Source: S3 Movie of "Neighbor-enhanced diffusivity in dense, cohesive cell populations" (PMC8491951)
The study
The authors film MDA-MB-231 human breast cancer cells crawling on a flat culture dish as free single cells, as pairs (doublets), as groups of four and as a confluent layer. They track the cells and compare their movement with a cellular Potts computer model.

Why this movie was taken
It shows the experimental doublets, two cells in contact, formed by division or by chance encounter in low-density culture. No drug treatment or fluorescent marker is described; the paper mentions phase-contrast images, and cells appear bright on black. The frame is a montage of many small crops, apparently one doublet each; positions between crops have no meaning. The paper analyses 57 doublets pooled from three cultures, tracked for different lengths of time, and few crops remain in the last frame; probably a crop goes black when its record ends. Imaging used a 4X objective at 37.5 °C, with one image every 2 min (the movie may skip some). The printed clock runs from 0 to 1144 min. Scale bar 100 µm.

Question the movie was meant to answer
How do the two cells of a doublet move relative to each other over time, and how much does this vary between doublets?

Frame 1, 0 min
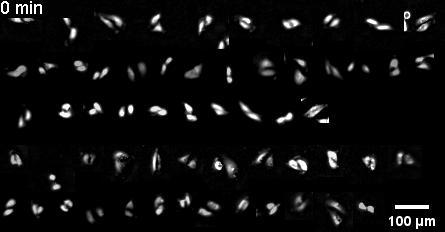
MDA-MB-231 cells are mesenchymal, invasive breast cancer cells that, in other work, crawl by pushing out an actin-rich lamellipodium, gripping the dish through integrin adhesions and pulling the rear in with myosin. They make little or no E-cadherin, so partners are probably held together weakly compared with epithelial cells. In a doublet, each cell's free edge can protrude while the shared contact probably limits protrusion there. Depending on how the two polarities align, the pair could circle, travel together, stall or pull apart, and the movie asks which of these happens and how variably.

At the start, most crops hold two cells lying against each other or across a narrow dark gap, each body roughly 20–30 µm long. Because phase contrast favours thick cell bodies, a thin lamella could bridge such gaps unseen. The pairs already differ: some cells lie flank to flank as parallel spindles, some are joined end to end, and others are offset or curved around each other. Several pairs are compact and rounded, which would fit recent division, though chance meetings could look the same. The elongated and wedge-shaped cells suggest spreading and polarity, but one frame cannot reveal direction or rotation.

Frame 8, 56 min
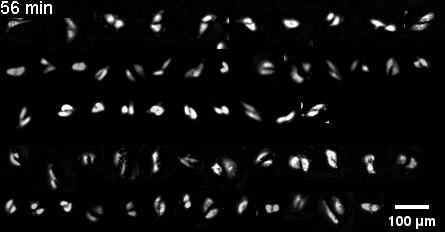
Some doublets have begun to circle, which fits partners pushing in opposite directions along their shared contact while staying attached. One bright pair lies side by side at both ends of the interval, but its contact swings steadily counterclockwise by nearly a half-turn in between, so the cells have probably traded places in about 56 min. A smaller end-to-end pair holds its axis for half an hour, then turns by more than a right angle in about 24 min. That delay suggests polarity had to realign before rotation began. Lamellipodia are not resolved, so one cell crawling around a slower partner remains possible.

Circling is not universal. A broad, stacked pair barely turns, perhaps because its polarities are opposed or weak, while two long spindles slide from nearly end to end into greater overlap, showing that the contact can shear without breaking. One pair of small, rounded cells stretches into thin, elongated shapes, consistent with respreading after division. Most partners stay close, so weak adhesion does not mean prompt separation.

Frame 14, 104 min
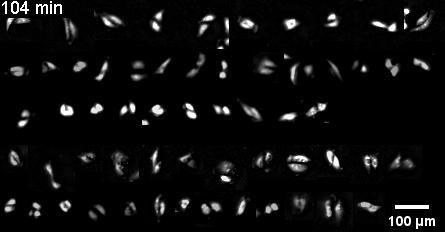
Circling continues in several doublets, and the cells within a pair do not always contribute equally. In one broad, closely apposed pair, the contact swings counterclockwise by nearly a right angle in 48 min, slowing toward the end, while both cells stay pressed together. This fits opposed protrusive forces turning the doublet as a unit. A small rounded pair turns faster, its cells passing through a side-by-side arrangement and nearly trading places between about 64 and 104 min.

Another doublet supports the alternative raised earlier: a compact bright cell elongates and moves from one flank of its broad, dim partner to beneath it, while the partner shifts little. Here one motile cell is probably crawling along the edge of a well-spread, slower neighbour.

Contacts also shear both ways. One flank-to-flank pair slides nearly end to end, while another end-to-end pair shortens into a single spindle-like outline, perhaps by overlapping. The stacked pair still barely turns, so the variability persists.

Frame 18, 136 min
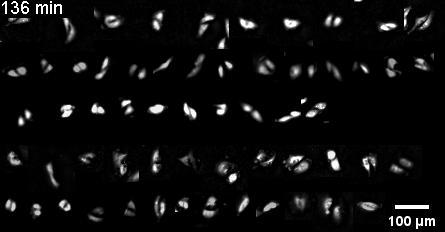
Rotation in these doublets slows, restarts and differs in direction. The broad, closely apposed pair that swung by nearly a right angle before 104 min slows as its contact comes level at about 112 min, then tilts on counterclockwise by roughly 35° by 136 min. Thin, ruffle-like projections extend from the upper cell's leading end and, around 128 min, from the partner's opposite end. They are probably lamellipodia, giving the first fairly direct support for opposed protrusions generating torque.

The stacked pair that had barely turned now starts the other way: its contact stays level until about 112 min, then tilts clockwise by roughly 45° by 136 min. Its long stall was therefore a pause, perhaps while the two polarities reoriented. A pair in another crop also turns clockwise as one cell thins into a crescent around the other, so direction differs between doublets. Elsewhere, rotation comes in bursts: one pair swings from stacked to side by side by about 120 min and then holds, while another turns nearly a right angle, mostly before 120 min.

Shear also continues. Two overlapping cells slide nearly end to end by 120 min and remain touching, suggesting that their contact remodels without releasing.

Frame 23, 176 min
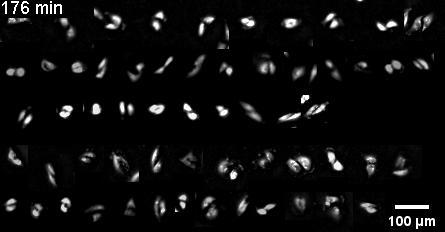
Opposed crawling sustains rotation in the broad doublet after its brief slowing. Its contact swings counterclockwise by roughly another 90–100° in 40 min, passing vertical near 160 min without an obvious pause, while the cells stay closely apposed. Thin projections again lie near both leading ends, supporting the view that each probably pulls forward with its own lamellipodium. The stacked pair that started late carries its contact on clockwise to upright by about 168 min. The crescent-shaped cell also continues clockwise around its partner and becomes compact, so its wrapping was transient.

Other doublets mainly shear. Several long spindles slide from nearly end to end into greater flank overlap, while one stacked pair slips the opposite way into an end-to-end V by 160 min. Another pair lies flank to flank at about 160 min, then becomes end to end within 16 min. Such rapid exchange fits weak adhesions that release and re-form as cells crawl, though adhesion turnover is not visible. Sliding and circling may share one cause, with polarity and cell shape deciding which results.

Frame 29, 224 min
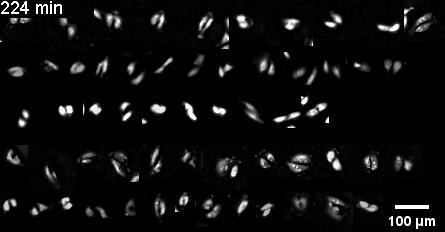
Circling continues in bursts, and the doublets change mode without visibly coming apart. The broad doublet slows markedly: its contact is still about 25–30° short of level at 192 min and only creeps to within about 10° of it by 224 min, with the cells tightly apposed. The torque has therefore faded while contact remains, probably because the polarities no longer oppose each other effectively. Two nearby pairs go from stacked to side by side, about a right angle.

Two parallel spindles show how shape may enter: one moves up and over its partner, taking them from flank to flank to nearly end to end within 16 min. They shorten while moving, then elongate again, stacked, as turning slows. Temporary loss of spreading, perhaps with weaker substrate grip, could ease this exchange.

Another pair slides from end to end into full flank overlap by 192 min, then is end to end again by 216 min; whether the cells passed each other or reversed is unclear. A long end-to-end pair hardly moves throughout, fitting outward pulls that balance, though weak polarity would look similar.

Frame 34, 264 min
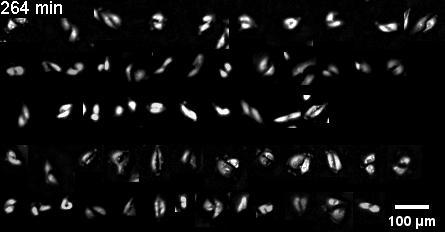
The broad doublet speeds up again in the same direction after its slow phase, so near-stalling did not erase its rotational bias. Its contact stays nearly level until about 232 min, then swings counterclockwise to a steep angle by 264 min, with the cells still pressed together. Probably each cell kept or rebuilt a protrusive front on the same side; the creep never reverses between frames, so a hidden change of direction is unlikely.

A smaller pair shows weaker coupling. It turns from stacked to side by side within about 16 min, then its cells round up and sit across a wider dark gap, their centres roughly 40 µm apart. They may be detaching or joined only by thin, unseen lamella, but they stay near each other.

Elsewhere, two pairs slide from offset or end to end into full flank contact, and a compact cell crawls up the side of its broad, dim partner, again suggesting unequal motility. Several other pairs turn by about a right angle, while the long end-to-end pair remains nearly stationary.

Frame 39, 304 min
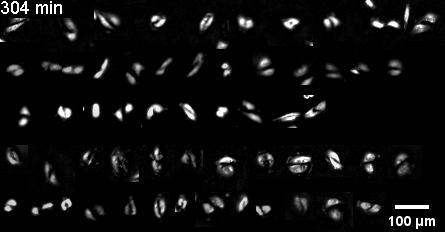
The broad doublet makes another burst of opposed crawling, then stalls. Its contact swings counterclockwise by roughly a right angle until about 296 min and is level at 304 min, completing a half-turn since its previous level pause, with the partners exchanged and still pressed together. Similar turning before and after that pause favours persistent rotational bias over a reversal. Another broad pair turns the same way by only about 30°.

Shear runs both ways: two overlapping spindles slide nearly end to end by 288 min, while a long end-to-end pair slips into flank overlap. A third pair shortens around 280–288 min, then re-elongates in a more stacked arrangement, again linking reduced spreading to rearrangement.

One V-shaped pair stretches apart, leaving a dark gap between its cell bodies by 304 min; outward pulls probably exceed the contact's hold, though an unseen tether may remain. The pair suspected of detaching has not dispersed: one cell becomes wedge-shaped and the centres stay about 40 µm apart, so a visible gap need not mean lasting separation.

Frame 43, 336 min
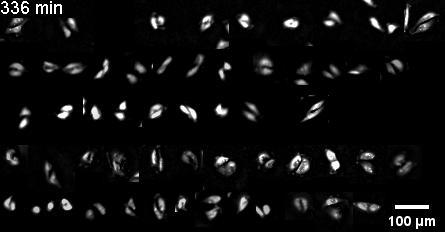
Opposed crawling starts another turn in the broad doublet, again counterclockwise, so its rotational bias outlasts a further stall. The contact leaves level slowly, reaches about 25–30° by 320 min and is steep by 336 min. The upper cell keeps a pointed end on its trailing side until about 320 min, then loses it as turning speeds up. Rear retraction may therefore have been the brake, so restarting need not require polarity to reorient. The adjacent crescent-shaped pair turns clockwise, showing again that direction is set within each doublet.

Another pair shortens at 312 min and slips from flank to flank to end to end by 320 min, then largely holds. This strengthens the link between reduced spreading and fast rearrangement. Two long spindles shear the opposite way without obvious shortening, so contraction is not required.

One small pair rounds up across a clear gap, with its centres about 45 µm apart, leaving detachment unresolved. Two crops go black, probably because their records end.

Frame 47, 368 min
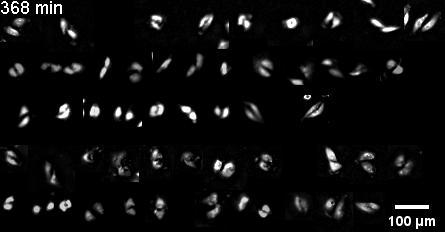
Sliding alone can probably exchange partners. In one doublet, two offset spindles draw level flank to flank by about 352 min. They then slip on until they lie end to end at 368 min, apparently in the opposite order, and both become compact. Contact looks continuous, as expected if weak adhesions turn over while each cell crawls past the other.

A pair with a clear gap at 336 min reconnects: its compact cell spreads into a spindle, and the bodies meet by about 352 min. Visible separation can therefore be reversed, whether through an unseen tether or a chance re-encounter. Other contacts loosen: one stacked pair swings side by side after 352 min and opens a gap, and two long parallel cells draw apart.

The crescent-shaped pair turns clockwise by roughly 45°, mostly before 352 min, then slows. Another broad pair turns counterclockwise as its brighter cell becomes compact. The broad doublet followed earlier goes black by 344 min, probably because its record ended, so its last turn is incomplete.

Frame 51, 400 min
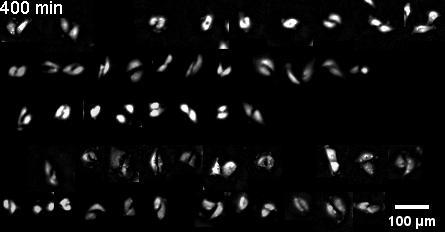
Loss of spreading can also loosen a doublet. In one pair lying flank to flank, a cell retracts from a spindle into a small, very bright sphere between about 376 and 392 min, and a narrow gap opens beside its dimmer partner. The speed and roundness suggest mitotic rounding, when cells dismantle most substrate adhesions, but strong contraction or early death would look similar and no division is seen yet.

Circling does not require touching cell bodies. The small gapped pair, its centres still about 35–40 µm apart, turns counterclockwise by roughly 60° by 400 min, one cell lengthening on the way. An unseen lamella may couple them, though independent crawling remains possible. Three tighter pairs make about a quarter-turn.

Loosened contacts recover too: the two long cells that drew apart end up nearly end to end, one now compact. Another end-to-end pair slides into overlap by 384 min and out again by 400 min, by passing or reversing. Three crops go black, probably as records end.

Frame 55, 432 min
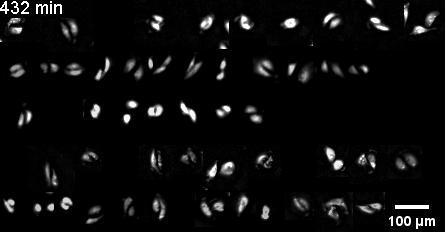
Steady opposed crawling still turns tightly joined doublets. One bright stacked pair becomes side by side by 432 min, its contact swinging counterclockwise by about 90° in 32 min without pausing. The gapped pair adds only about 20° in that direction, its centres still over 40 µm apart, so its partners remain loosely coupled or simply close.

The cell that formed a bright sphere by 392 min lengthens slightly from about 424 min but stays compact and bright, with no extra cell visible. Staying intact and changing shape weakens the mitotic and early-death readings and favours contraction or poor spreading, though unresolved daughters are possible.

Contacts slide both ways: one flank-to-flank pair shifts nearly end to end within 8 min and holds, while another slides steadily into full overlap. Two parallel spindles shorten to small bodies as they rearrange, again linking lost spreading to partner exchange.

A third cell crawls in beside one spindle pair, so not every doublet stays isolated. Two crops go black, probably as records end.

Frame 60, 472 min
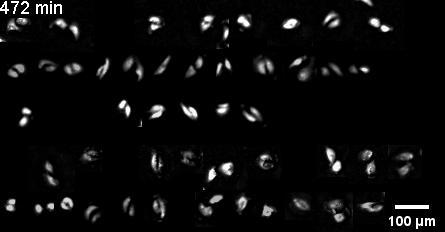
Circling can persist across changes in spacing and shape. One tightly joined bright pair, side by side at 432 min, swings counterclockwise by about another 90° to a level contact by 464 min without an obvious stall, so opposed crawling probably continues. The gapped pair turns the same way by roughly 50° as its centres close from about 45 to 25 µm and the bodies meet. Continued turning through re-approach favours some coupling, perhaps by unseen lamella, though chance re-encounter remains possible.

Sliding also continues. Two flank-to-flank pairs become end to end, one by 448 min and one while shortening by 464 min; a long overlapping pair shortens and separates into offset bodies. Elsewhere, one cell rounds brightly near 448 min and becomes wedge-shaped again by 456 min, too brief for typical mitosis and more like transient contraction.

The third cell beside one spindle pair leaves its crop without joining. Two crops go black, probably as records end.

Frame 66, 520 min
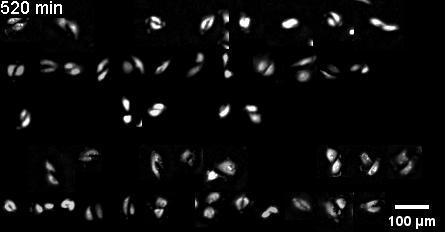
Circling again does not depend on constant spacing. The formerly gapped pair, just re-met at 472 min, turns a further 140° or so counterclockwise, mostly while its bodies are close, then from about 504 min draws apart until its centres are roughly 45 µm apart. Repeated turning in one sense across two separations favours some residual coupling or persistent polarity, though a tether remains unseen.

Handedness can also flip within one doublet. A tightly joined pair that had circled counterclockwise for nearly three turns held an oblique contact from about 424 to 472 min; it now swings about 90° clockwise by 520 min, still pressed together. Both cells have probably repolarised toward their opposite ends during the pause. Another tightly joined bright pair keeps turning counterclockwise: its cells become compact, lie side by side around 496–504 min and are stacked again by 520 min, probably with the partners exchanged. A third pair goes clockwise: two parallel spindles meet at one end by 488 min, swing end to end by 504 min, then shorten and open a gap. Outward crawling may pull such end-to-end contacts open, because little flank contact remains to hold them.

Elsewhere, a flank-to-flank pair slides end to end, and two others shorten as they rearrange. Two crops go black, probably as records end.

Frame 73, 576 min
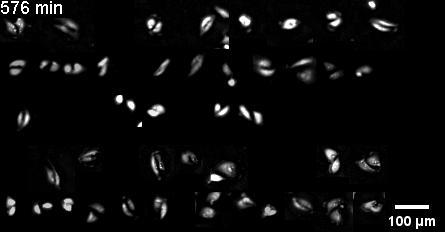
Sliding toward full flank contact is prominent in this interval. At least three end-to-end doublets draw into long overlapping spindles by about 560–576 min, probably because each cell crawls inward past its partner while weak contacts turn over. Spread shape alone does not stop this, as cells in one pair lengthen while they slide.

Circling continues too. The tightly joined bright pair makes about another half-turn counterclockwise, mostly between 528 and 560 min, then slows. The gapped pair also turns roughly 60° the same way, with its centres staying about 35–40 µm apart, again favouring loose coupling or persistent polarity over close contact as the requirement.

Another separated pair nearly meets by 544 min, then moves apart to about 40 µm as one cell becomes a bright sphere. Its dim partner tapers toward that cell, which could be a thin link or just a trailing end. Contraction or mitotic rounding could explain the sphere. Two crops go black, probably as records end.

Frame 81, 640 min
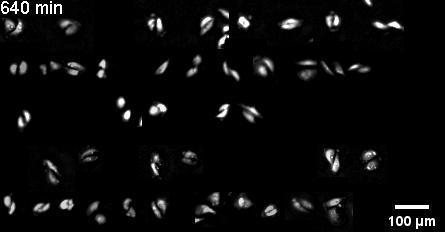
Opposed crawling and loose coupling both still turn doublets counterclockwise. A tightly joined bright pair goes from a level contact at 600 min to side by side by 632 min, about a right angle without a stall. The gapped pair turns roughly 140°, mostly from 608 to 632 min as its centres close from about 40 to 25 µm; they then part to about 40 µm again. This repeats the approach, turn and separation seen before, so close contact probably helps turning even if persistent polarity or an unseen tether maintains its direction.

The bright sphere left unexplained at 576 min re-spreads from about 600 min and meets its partner end to end as a spindle. With no extra cell visible, transient contraction is likelier than division.

Unequal motility also persists: a bright cell crawls and flattens along the lower edge of a broad partner that barely shifts. In another doublet, overlapping spindles slide end to end. Two crops go black, probably as records end.

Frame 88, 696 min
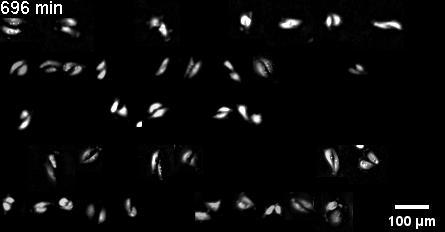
Rotational bias persists in one doublet but flips in another. The tightly joined bright pair swings its contact counterclockwise from steep to level by about 672 min, then roughly 25–30° more, as continued opposed crawling would produce. The gapped pair followed earlier, after many turns in that sense, draws in from about 40 to 25 µm and turns clockwise by roughly 140°, mostly from 664 to 696 min. This weakens the idea of a fixed polarity direction or a tether that sets handedness. Approach still coincides with turning, so closeness may matter more, although cells crawling at a steady speed also sweep a larger angle when they are nearer.

Sliding also exchanges partners. One V-shaped pair draws flank to flank by 656 min, then shortens into an end-to-end pair by 680 min, probably in the opposite order. Another end-to-end pair slides into long flank overlap, while two gapped cells re-meet by 672 min.

In a spindle pair, one cell becomes a bright sphere within about 8 min, by contraction or mitotic rounding. Four crops go black, probably as records end.

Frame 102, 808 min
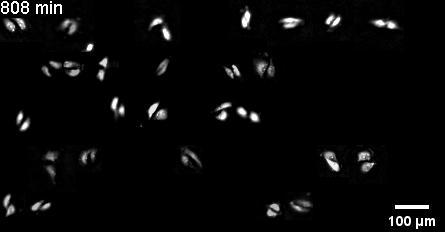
Circling still repeats in this shrinking set of doublets, even when the contact loosens. One bright pair turns counterclockwise from stacked to side by side by 736 min, where its bodies part to about 35 µm, and is stacked again by 792 min, with the partners probably exchanged. A lost flank contact therefore need not end rotation, although unseen lamella may still link the cells. Its tightly joined neighbour instead turns only slightly, then stalls as one cell becomes broad, round and dim. That cell has probably spread and lost polarity, leaving its spindle partner without an opposing crawler.

The bright sphere seen at 696 min re-spreads by about 736–752 min with no extra cell visible, again favouring transient contraction over division. Its pair slides into flank overlap, then shortens and ends end to end. Another pair shortens from long overlapping spindles to end-to-end bodies between 792 and 808 min, while others slide into overlap.

About ten crops go black, probably as records end.

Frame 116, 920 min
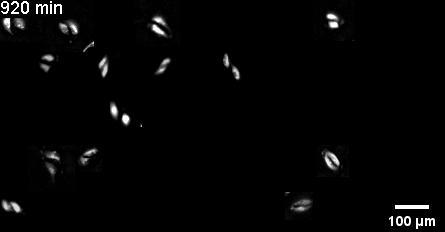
Rotation resumes when both cells change shape. In the stalled pair described at 808 min, the broad, round, dim cell draws in and then lengthens along the contact, while its spindle partner shortens and re-elongates. Their contact swings counterclockwise by roughly 60–75°, mostly after about 864 min, then the crop goes black. This fits loss of polarity as the earlier brake. A compact bright pair turns differently: its elongated outline barely changes while the contact inside it swings about 150° counterclockwise, so partners can circle within a fixed envelope.

Another pair shows how a contact may give way. Two parallel spindles shorten by 824 min, slip end to end by 848 min and pull apart to about 50 µm by 880 min. Each cell at times tapers toward its partner, and both are elongated again at 920 min, consistent with outward crawling against a thin link or trailing tail. A neighbouring pair parts to about 45 µm while still turning counterclockwise.

Sliding runs both ways: a V-shaped pair draws flank to flank, while an overlapping pair slips nearly end to end. About half the crops go black, one soon after a third cell enters, perhaps because it was no longer an isolated doublet.

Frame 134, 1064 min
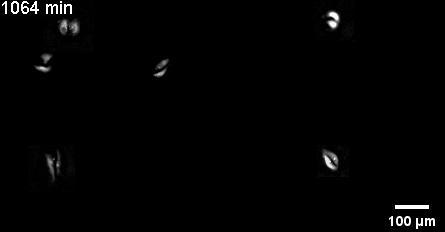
Steady opposed crawling drives a full turn in one broad doublet, whose closely apposed cells circle counterclockwise by about 360° in 144 min, apparently without a long stall. A smaller, looser pair makes about a half-turn the same way and exchanges partners, its cells curving around each other in turn; it had kept circling clockwise until about 904 min, so its handedness has flipped. A tightly joined bright pair instead turns clockwise, from side by side at 968 min to stacked by 1016 min, so handedness still differs between doublets.

Separation proves reversible. The pair that had pulled apart to about 50 µm closes to roughly 25 µm by 944 min, and its neighbour's cells meet by 992 min as a third cell approaches. The gap at 920 min was therefore no final detachment, though a tether and chance re-encounter remain indistinguishable.

Two dim cells slide from a T-like arrangement into long parallel spindles. The compact bright pair keeps its elongated outline while its contact turns a further 180° or so counterclockwise inside it, so the cells swap flanks without the doublet's shape showing it. Another flank-to-flank spindle pair holds its axis within about 30° until its crop goes black after 1032 min, consistent with balanced or weak polarity. Eight crops go black, probably as records end.

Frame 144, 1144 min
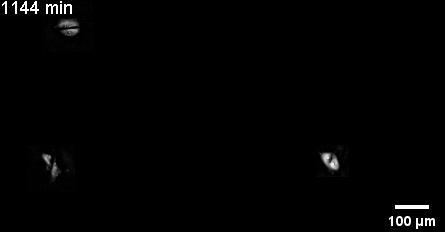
Opposed crawling still turns the tightly joined broad doublet. Its contact stays nearly upright until about 1088 min, swings roughly 60° counterclockwise by 1104 min, then eases to level by about 1128 min and holds, so rotation still comes in bursts without the cells parting.

Unequal motility better explains the two long parallel spindles. They lie flank to flank until 1088 min; one then shortens, appears across its partner's end by 1120 min as a T, and by 1144 min has turned to lie along the partner's upper opposite flank. The mover has probably rounded its neighbour's tip, again while less spread, although identities blur during the shortening.

A small spindle pair draws into fuller overlap and tilts only slightly. The compact bright pair again keeps its elongated outline while its contact swings about 120° counterclockwise, from lengthwise through crosswise to oblique, so it is circling inside that outline rather than only sliding. Three crops go black, probably as records end. Across the movie, doublets turn, slide, stall or part, often switching modes, and sometimes handedness, within one record.

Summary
Each MDA-MB-231 cell probably crawls with its own lamellipodium and slips along a weak, remodelling contact, so a doublet's motion depends on how two polarities and shapes combine. Opposed crawling fits the circling: one broad doublet turned counterclockwise from the start, slowed when its contact neared level (about 112, 192–232 and 304 min) and completed nearly two turns by 336 min. Thin projections near both leading ends (128–176 min) support this, though lamellipodia were barely resolved. A stacked pair held still until about 112 min, then turned slowly clockwise. Another broad doublet turned about 360° between 920 and 1064 min, then stopped with its contact level by 1128 min. Other pairs slid between end-to-end and flank-to-flank arrangements throughout, at times within 8–16 min, and sometimes probably exchanged order (368, 680 min). Where one cell was less motile, its partner crawled around it (104, 264, 640 min). Some bodies parted by 40–50 µm and met again (352, 472, 944–992 min), through unseen tethers or chance re-encounter. Crops went black progressively, probably as records ended, so late behaviour comes from few pairs; two to four remain after 1144 min, to 1328 min.

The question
The two cells most often remain close and change their relative position by circling, sliding or pausing, with intermittent separation. Speed, mode and direction vary widely. The fastest steady circler made almost five turns in about 15 h, while one broad flank-to-flank pair turned only about 50° between 56 and 696 min, and a pair gapped by about 40 µm kept its axis for roughly five hours (264–576 min). Direction is not fixed: one tight pair circled counterclockwise for nearly three turns, paused, then circled clockwise for the rest of its record (from about 480 min), and two others also reversed (about 664 and 904 min). Closer pairs turn faster in angle, but mostly as one crawling speed over a shorter distance would give. Contacts can also turn inside an unchanged outline (808–1144 min), so shape alone misses some circling. Identities blur during fast exchanges and small tight pairs are poorly resolved, so exact persistence times need better images.

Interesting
1. Counterclockwise turning is only modestly commoner: of 59 crops, 35 end with a net counterclockwise turn above 90° and 19 with a clockwise one; over the first 320 min it is 27 against 19, compatible with chance. Reversals within single doublets argue against a strong built-in handedness. Confidence in a population bias is low. Test: score more doublets, check image orientation, and perturb formins or myosin.

2. Cells often shorten as partners rearrange (224, 336, 432, 680 min), perhaps because weaker substrate grip eases sliding. Confidence is moderate for the association and low for cause, since some spindles slid without shortening (336, 576 min). Test: image paxillin and traction forces, and inhibit ROCK mildly.

3. Cells became bright spheres and lengthened again with no extra cell visible: two re-spread into spindles (about 576–632 and 696–736 min), while one stayed compact and bright for over two hours after 392 min. This suggests transient contraction or poor spreading rather than completed division; freely crawling single cells in the same study can also stay small and bright for hours, then flatten. Confidence is moderate; mitotic slippage or unresolved daughters remain possible. Test: film at higher magnification with histone and cell-cycle reporters.

